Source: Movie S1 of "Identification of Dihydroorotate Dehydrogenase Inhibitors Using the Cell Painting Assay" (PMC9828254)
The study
The authors use image-based profiling of cells to look for compounds that affect de novo pyrimidine biosynthesis, in particular the mitochondrial enzyme DHODH. They then follow cell growth with such compounds, with or without added metabolites such as uridine.

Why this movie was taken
It is the solvent control for the growth experiments. Human HCT116 cells were seeded at 2,000 per well in a clear 96-well plate, kept overnight, then given fresh medium with DMSO. They were imaged in an IncuCyte; the methods state every 2 h for 96 h after treatment start. Single panel, greyscale, no fluorescent marker. The printed clock runs from day 0, 0:00 to day 3, 1:00 in the last usable frame. Field 1.70 x 1.27 mm; scale bar 300 µm.

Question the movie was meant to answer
How do the number, shape and coverage of HCT116 cells change, if at all, over about three days in solvent control conditions?

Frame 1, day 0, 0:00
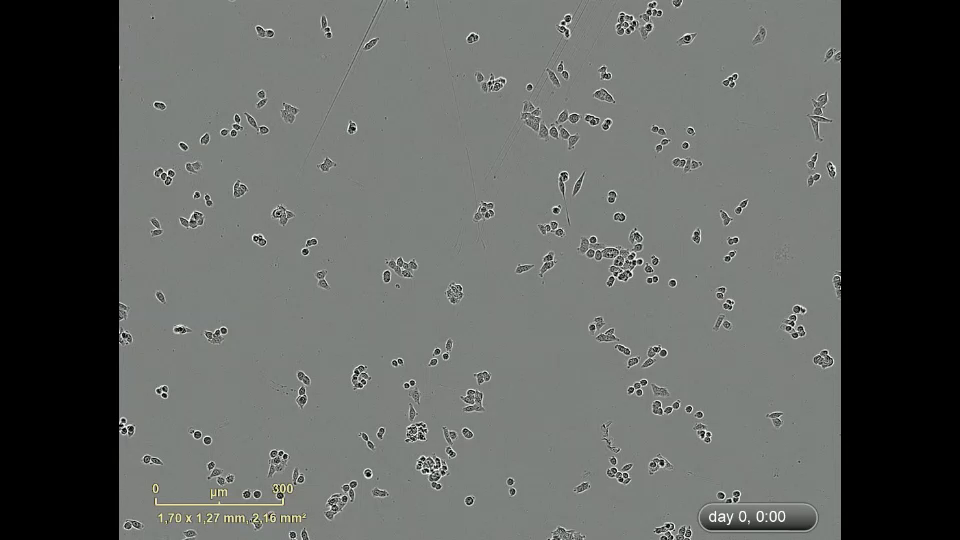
HCT116 cells are human colorectal carcinoma cells that attach to plastic, spread, divide and, in other cultures, build cohesive epithelial islands through cadherin-based junctions. Each division requires pyrimidine nucleotides for DNA and RNA, as well as for the UDP-sugars and CDP-lipids used to build glycans and membranes. Cells make them de novo, with DHODH in the inner mitochondrial membrane oxidising dihydroorotate to orotate and passing the electrons to ubiquinone, or salvage uridine from outside. The study looks for compounds that cut the first route. This well may hold DMSO alone, with that route intact, but its file carries no label and the file order does not match the movie list, so DMSO plus uridine, or even a compound rescued by uridine, remains possible; salvage would then be well supplied.

At the start the population is sparse, with cells covering under a tenth of the surface, about 7%, and most of the plastic free for expansion. Cells sit singly, in pairs and in small clumps; some pairs are probably recent sisters, though cells that settled together would look the same. Some cells are flattened, polygonal or spindle-shaped, so they have adhered and spread, while many remain compact and rounded with bright rims. So many round cells probably reflect incomplete spreading or the recent medium change, with some in mitosis; one frame cannot separate these, or exclude dying cells.

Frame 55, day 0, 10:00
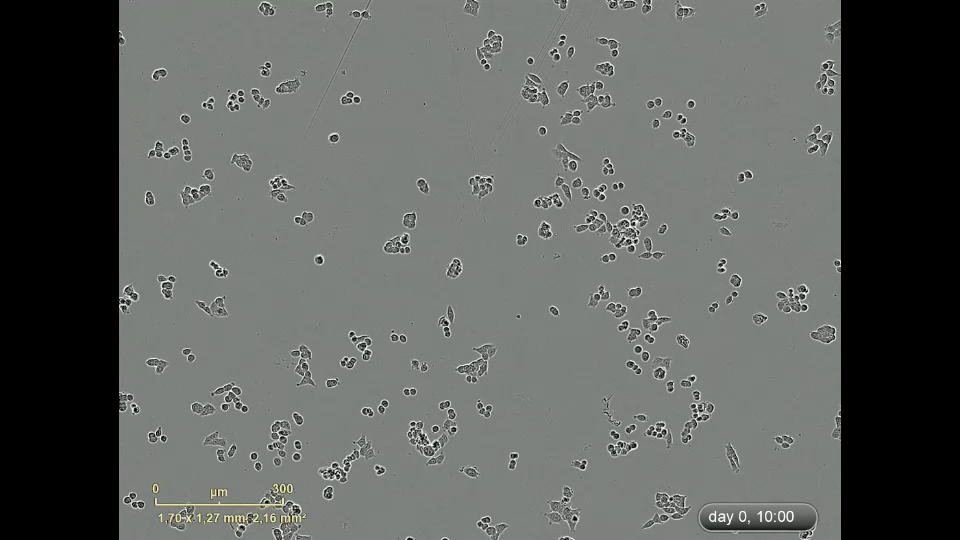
HCT116 cells are still building up slowly, with rearrangement more obvious than expansion: coverage rises by only about a third in ten hours, and most of the plastic remains open. Some singles and pairs have become groups of three or more, probably through a mix of division and migration, since most sisters cannot be traced reliably here. Area is growing more slowly than the roughly 17 to 22 h doubling usually quoted for this line, so incomplete spreading, or a lag after the medium change, probably hides or delays growth. Stored nucleotides could support this rise, so it says little yet about pyrimidine synthesis.

Cell shape is reversible. Near the lower centre, a tight ball of cells loosens and partly spreads within hours, then shows rounded cells again. Left of centre, two isolated spread cells pull into three round beads at 6:00 and then into one round outline from 7:00, so a lone round body can hold more than one cell. Actomyosin tension and changing adhesions probably drive this, with mitotic rounding contributing.

Loose material also moves early: one rounded cluster near the lower centre is gone by the first hours, probably never firmly attached, while two lumpy bodies settle onto bare plastic by 3:00 and then stay unchanged. Widespread death is not evident.

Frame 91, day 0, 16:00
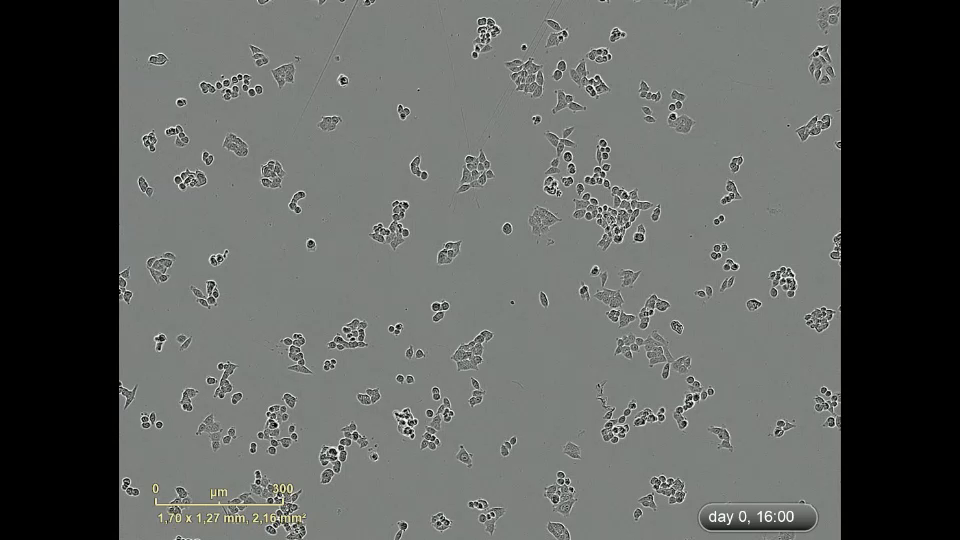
HCT116 cells are now combining division with spreading into cohesive patches. Near the centre, two compact clumps flatten over six hours into islands, one with pointed protrusions, and flat patches also appear down the right-hand trail of cells. Probably Rac-driven lamellipodia and new integrin adhesions are overcoming cortical tension while cadherin junctions keep neighbours together.

Some rounding now looks mitotic. In the left-centre, a small group of about three cells becomes about five small round cells by 14:00, then partly flattens. Below it, an oblong unit that persisted for hours becomes a round pair at 15:00 and a clump of three or four by 16:00, as expected if two sisters divided nearly together. Two isolated round bodies, one left of centre and one nearer the middle, stay round throughout, far longer than a normal mitosis of about an hour. The first formed when two spread cells compacted together, and the second showed three lobes at 10:00, so both are probably small groups pulled into one outline rather than single arrested or dying cells.

Expansion is quickening: coverage rises by about a quarter in six hours, though most plastic is still open. This is too early to test nucleotide supply.

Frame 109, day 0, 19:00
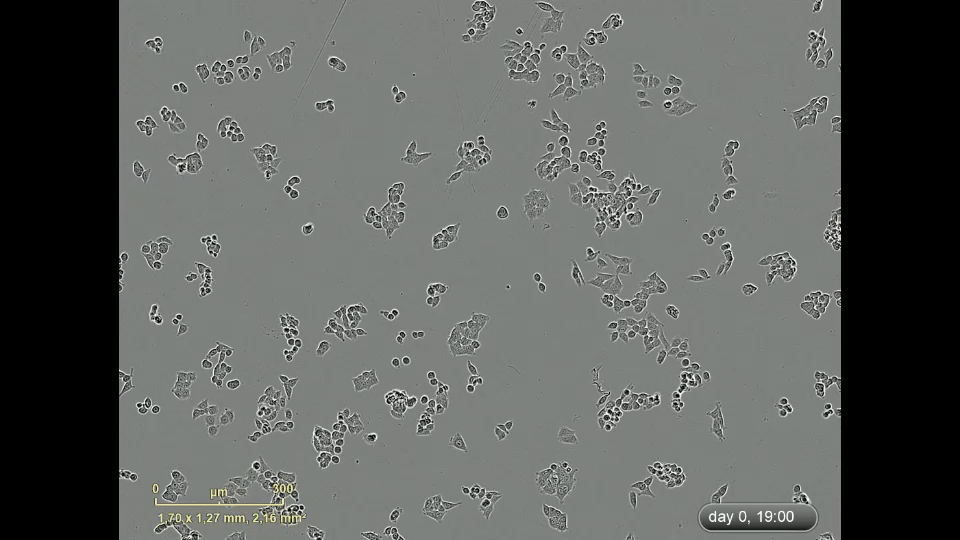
HCT116 cells are dividing asynchronously, and some single cells now give clearer evidence than the clumps did. An isolated spindle-shaped cell is split into two by 18:00 and remains two rounded cells at 19:00, a small round body near the upper-left cluster turns two-lobed by 18:00, and a neat trio of round cells becomes a foursome. For the spindle, single for at least eight hours with no neighbour close by, division is the simplest reading: cortical tension rises as the cell rounds, then cytokinesis separates daughters that have yet to respread. The lobed body is weaker evidence, because compacted groups can also become lobed. The two isolated round bodies have still not opened, as expected if compact groups hold together under tension.

Spreading continues but is not one-way. The beaded clump near the right edge flattens into a cohesive patch with pointed margins, probably through lamellipodia and new integrin adhesions, while a flat upper-left island breaks into round cells and the central island partly rounds again. Several synchronised mitoses or simple contraction could explain this. Despite these reversals, coverage rises by about a fifth in three hours, so division and spreading together now outpace contraction.

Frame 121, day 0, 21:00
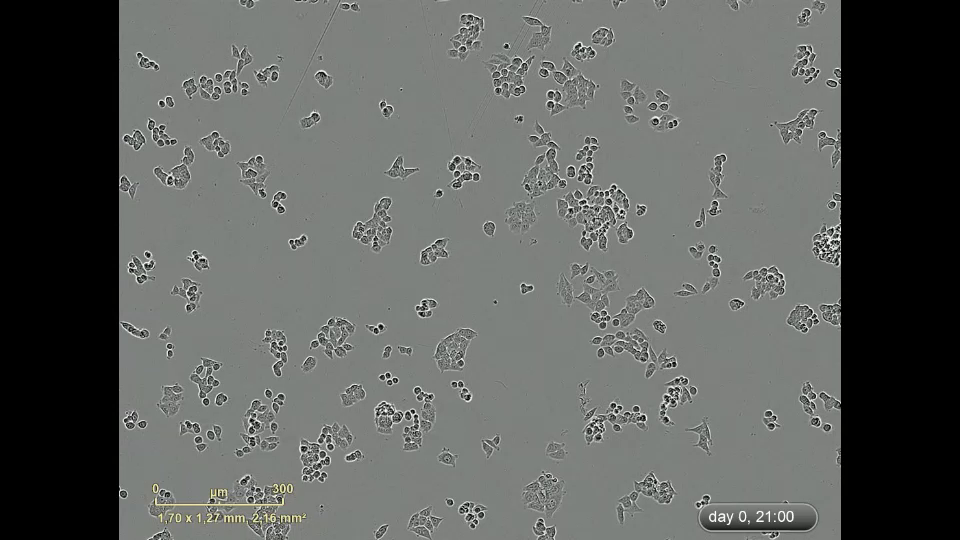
HCT116 cells are now completing divisions or reopening from compact groups in several separate places. The round body left of centre, single in outline since 7:00, becomes a chain of about four beads by 21:00. A normal mitosis lasts about an hour and gives two daughters, and this body formed from two spread cells, so sisters that stayed compacted, and perhaps divided meanwhile, are probably separating; it was not dead. Another round body, beside the lower-left clumps, becomes an elongated pair, which could be a simple division. The round body near the centre still has not opened, but it looks slightly flatter, so adhesion is probably returning.

Below centre, a neat round pair becomes three and then about four cells, as expected if sisters keep similar cell-cycle timing and divide within an hour or so of each other. Nearby, two rounded cells become angular, probably as adhesions re-form.

Spreading remains reversible: an upper-left flat patch beads up, while a clump near the right edge fuses into a smoother island, probably through tighter cell–cell contacts. Coverage rises by about a tenth in two hours, a pace that would double the covered area in roughly 14 h. That is faster than this line usually doubles in number, so spreading is adding to division.

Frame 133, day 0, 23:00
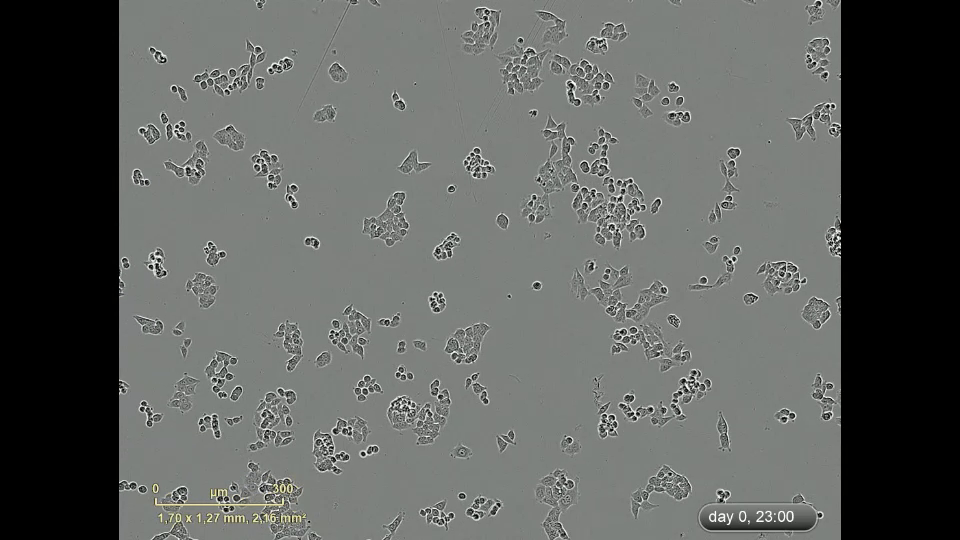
HCT116 cells are still shifting between spread and contracted states, with cell division adding to the exchange. Right of centre, one of two neighbouring spindle cells stays stretched until 22:00, then rounds up by 23:00 while its partner remains flat. In the flat patch to the left, two small round cells appear over the same hour. These changes fit mitotic entry and a recent division: adhesions shrink and cortical myosin tension rises only in the dividing cell.

Other changes involve whole groups. A beaded clump near the right edge smooths into a flat sheet within an hour, whereas a flat patch left of centre becomes about seven round cells and a spread unit farther right narrows to a spindle. Loss of adhesion or contraction probably contributes, alongside any mitoses.

The daughters of the isolated spindle cell near the centre, two clear cells at 18:00–20:00, look three-lobed at 21:00 and share one round outline by 23:00. Sisters probably pull together by cortical tension and cell–cell adhesion, so lobes and outlines alone are a poor count of cells. The round body nearby becomes slightly flatter and more angular, making persistent arrest less likely. Coverage barely changes.

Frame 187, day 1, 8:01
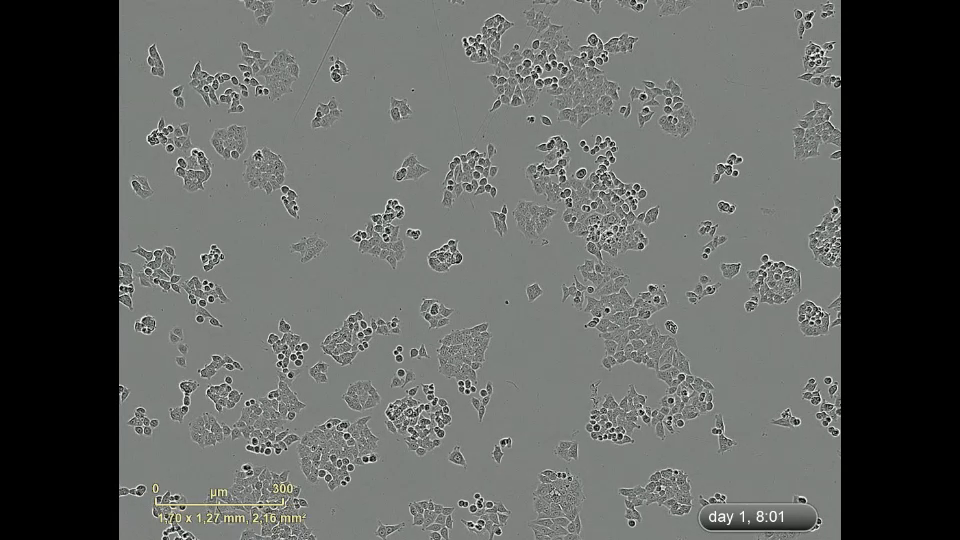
HCT116 cells now turn division into visible expansion: over nine hours islands enlarge, neighbours join, and coverage rises by more than half, to a little over a quarter of the surface, though much plastic remains open. At the top, two adjoining clusters become one broad sheet by about 5:00, and broken groups in the right-hand trail link into a more continuous epithelium-like band. Their margins probably meet through lamellipodial spreading and growth, then cadherin junctions hold them together.

In the upper left, a beaded clump becomes a smooth, flat sheet, while a round pair left of centre spreads into a pointed patch of several cells. Division plus adhesion is the simplest explanation for the pair; for the clump, spreading alone could account for much of the gain in area. Near the centre, the rounded unit that descends from the divided spindle cell turns angular and spreads, so its compaction was neither death nor permanent detachment.

Contraction continues: one lower-left island is flat until about 6:00, then loosens into round cells. Expansion at 32 h does not yet show that pyrimidine supply is intact: other wells of this study that later stop growing have enlarged their covered area just as much, three- to fourfold, by this time.

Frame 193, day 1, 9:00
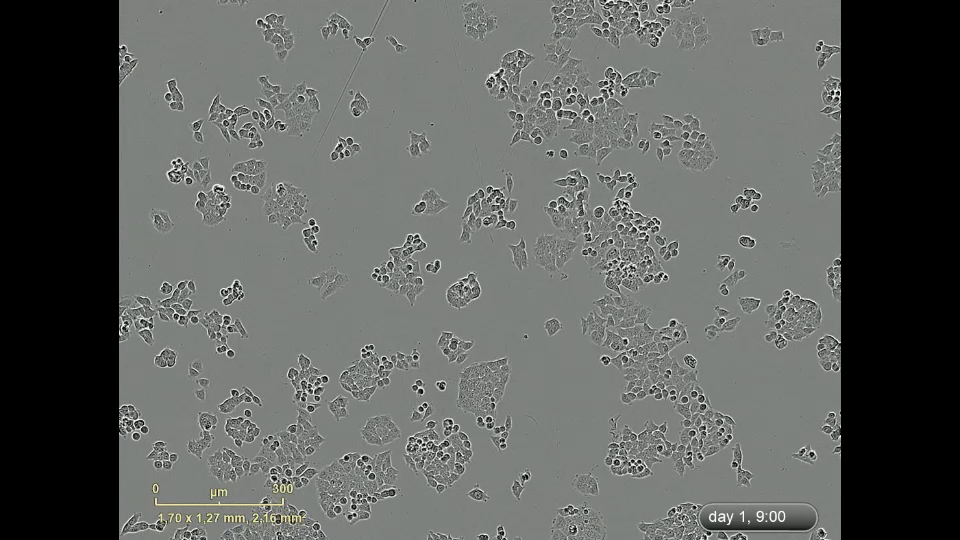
HCT116 cells divide and reshape locally in this hour without a clear gain in coverage. The whole population appears displaced because the imaged area shifted, so this is not migration, and newly visible edge cells are not growth.

The clearest probable division is in the small group left of centre, where one round cell above two spread neighbours is replaced by two smaller round cells, as cytokinesis would produce. Lower left, a round cell beside a spindle gives way to a small pair next to a round cell; probably one divided while the spindle released its adhesions and rounded.

In an upper-left flat patch, several cells along one margin bead up while the rest stay spread. Clustered mitoses or local actomyosin contraction could each explain this. The beaded top of the central-left clump partly smooths and spreads, so cohesion is strengthening there as it loosens elsewhere. Divisions like these still fit adequate nucleotide supply.

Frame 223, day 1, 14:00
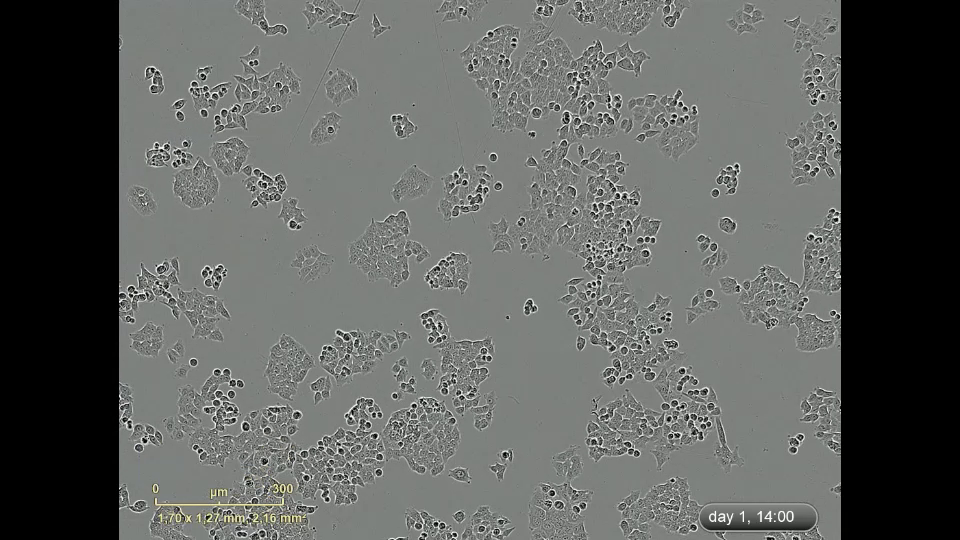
HCT116 cells are now joining islands into larger sheets, and coverage rises by about a quarter over five hours, faster than before, even though the imaged area shifts. In the lower left, neighbouring islands become nearly continuous. Near the right edge, a clump beaded at 10:00 flattens by 11:00, then meets the large island beside it. Lamellipodial spreading probably closed these gaps, with cadherin junctions holding the margins together.

The central-left clump and an upper-left clump also smooth into sheets, whereas the flat patch beside the latter beads up. In the middle of the right-hand trail, large flat cells persist until 13:00, then many round up within an hour. Such opposite, fast changes in the same medium argue for local contraction or clustered mitoses rather than a well-wide stress.

The isolated spread unit near the centre resolves into four separate round cells at 13:00 and packs into a lobed clump by 14:00. It began as one spindle cell that had become two by 18:00 the day before, so two divisions within about 19 h fit normal cycling, though the flat stage hides when the second took place. Division still shows no sign of failing, but wells of this study that later stall look similar at this age.

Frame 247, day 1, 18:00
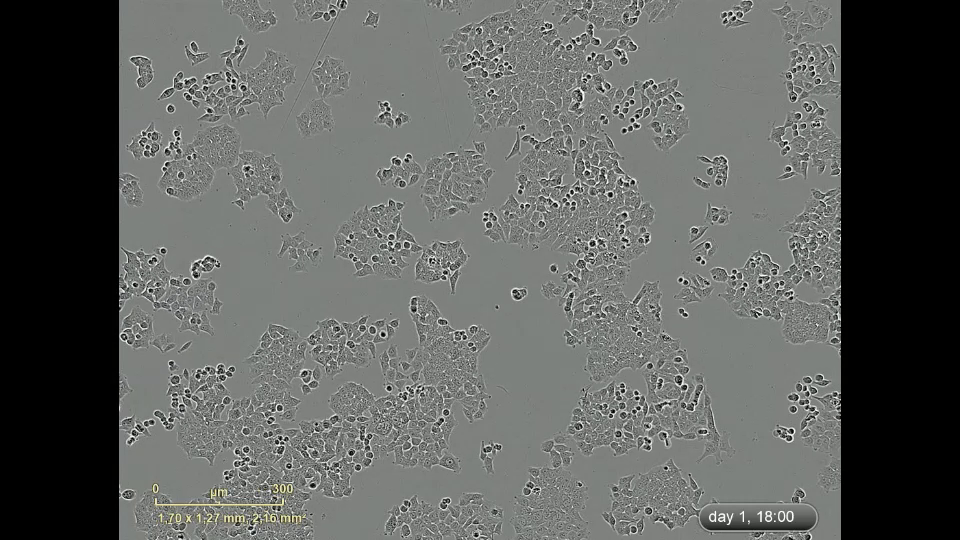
HCT116 cells are closing the gaps between islands, and coverage rises clearly over four hours. The lower-left islands, separated by channels at 14:00, form one nearly continuous mass by 18:00, and two flat upper-left islands meet and join. Division probably supplies the cells while lamellipodial spreading closes the channels and cadherin junctions seal the margins.

The beaded middle of the right-hand trail flattens by 16:00 into a smooth, packed sheet and stays flat. That rounding was therefore reversible, not death; clustered mitoses followed by respreading, or relaxed contraction, could explain it. Left of the trail, a beaded clump flattens as its smooth neighbour breaks into round cells, and a flat group at lower right beads up between 17:00 and 18:00.

The isolated four-cell group near the centre compacts to a single rounded outline by 15:00. Four cells were distinct two hours earlier, so this is compaction of sisters, probably by cortical tension and adhesion, and not loss of cells. Expansion still fits adequate pyrimidine supply.

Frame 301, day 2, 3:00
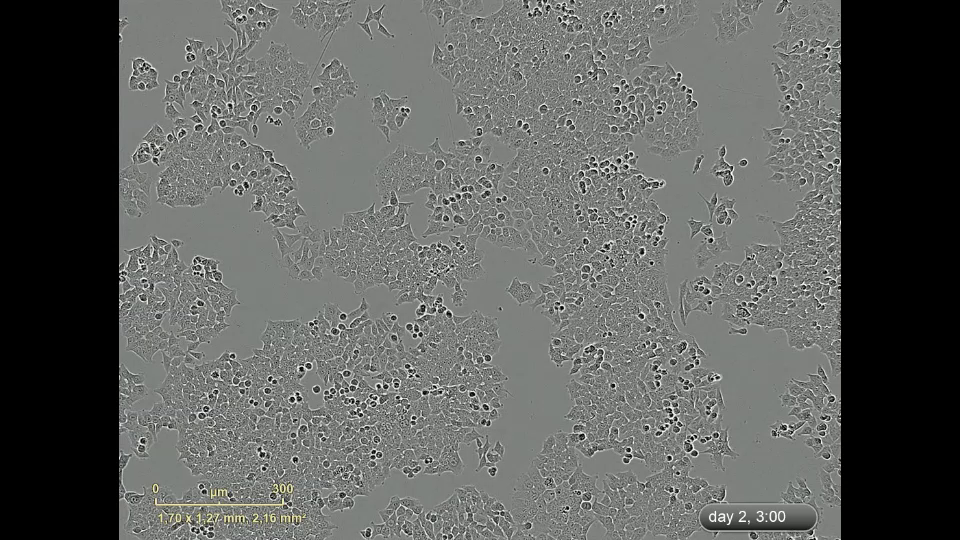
HCT116 cells turn separate islands into connected epithelial sheets over nine hours, and coverage rises from under half to well over half of the surface. The split between the middle and lower right-hand trail seals by about 21:00, the left-centre islands then meet the trail, and the lower-left mass fills its internal gaps. Division probably supplies the cells, while lamellipodial spreading and cadherin junctions close the seams.

Contraction remains reversible: the left-centre island beads around 21:00–22:00 and flattens by 0:00, and the lower-right clump mostly flattens by 3:00. By then many rounded cells lie singly or in pairs within flat sheets, as expected from asynchronous mitoses, though some loose or dying cells may be included.

The isolated compact unit near the centre spreads into a patch of several cells, so all that time in one outline it stayed alive and adhesive.

The covered area has now grown about eightfold. Three other wells of this study, probably those given a compound without uridine, are slowing near sixfold at this age, so this is where nucleotide supply starts to tell. Stored nucleotides alone would hardly sustain the growth here; synthesis, salvage or both must be adequate.

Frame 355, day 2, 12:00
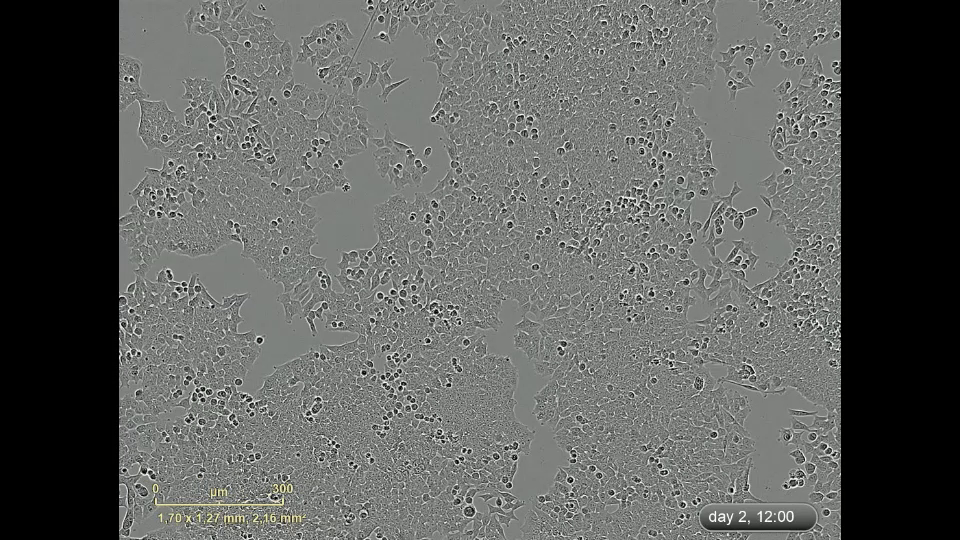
HCT116 cells are closing their islands into a nearly continuous epithelial monolayer, with coverage rising from about two thirds to about four fifths of the surface in nine hours. The upper-left islands fuse by about 9:00 and the left-centre island joins the lower-left mass by about 10:00. Between the right-hand trail and the right-edge sheet, spread and spindle cells occupy the channel as both margins advance, and much of it is sealed by 12:00. Such bridging probably combines lamellipodial crawling with new cadherin contacts, while division supplies cells.

The small isolated patch beside the trail beads up around 4:00–7:00, then flattens and merges, so contraction remains reversible. Sheet interiors look more finely packed, suggesting that division now raises density as well as area. Rounded cells persist singly and in clusters, probably many mitotic, with some loose or dying.

Two large, lumpy bodies near the lower-right gap lie within or on the advancing sheets. Both settled on bare plastic in the first three hours and kept a fixed outline there for more than a day before cells reached them, so they are probably debris or dead aggregates carried along by living neighbours. Growth shows no visible slowing from crowding or nucleotide shortage.

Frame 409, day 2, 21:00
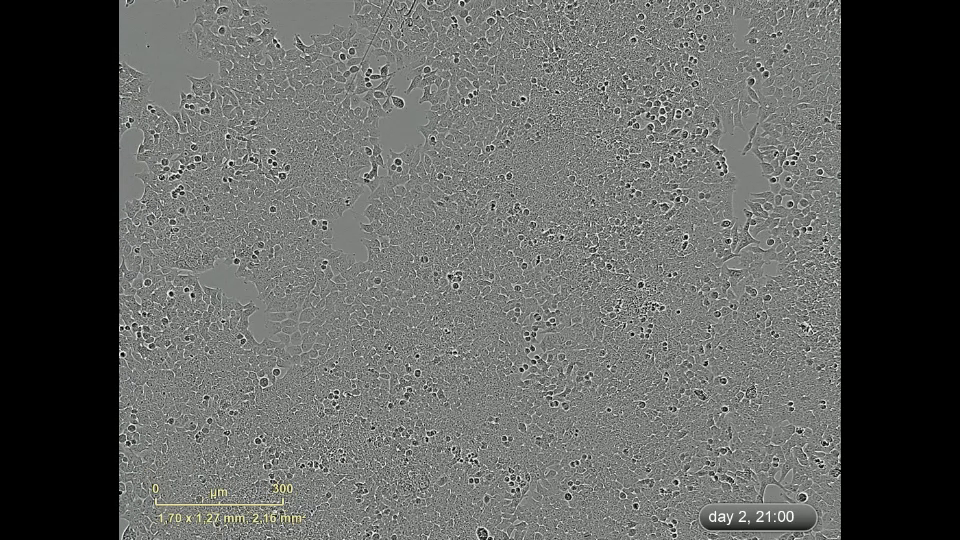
HCT116 cells are sealing the last channels into a nearly confluent monolayer, leaving only a few narrow gaps. The lower-central channel closes from its top end by about 15:00 and is essentially gone by 19:00. At the lower right, spindle and spread cells crawl across the opening until only a small hole remains near the corner, while the upper-right and left gaps shrink as opposing margins approach. Cells bordering the lower-left gap are larger and flatter than those in the packed interior, so spreading probably closes the space while division supplies the cells behind.

Rounded cells look fewer and more scattered than at 12:00–13:00. Relaxed contraction, or fewer mitoses as crowding begins, could explain this; counts would be needed to decide.

The two lumpy bodies at the lower right stay within or on the sheet for these nine hours as well, still without dividing or spreading, as inert material would.

With little free plastic, at about nine tenths covered, coverage now underestimates growth; any further proliferation must mainly raise density. Pyrimidine supply still shows no visible limit.

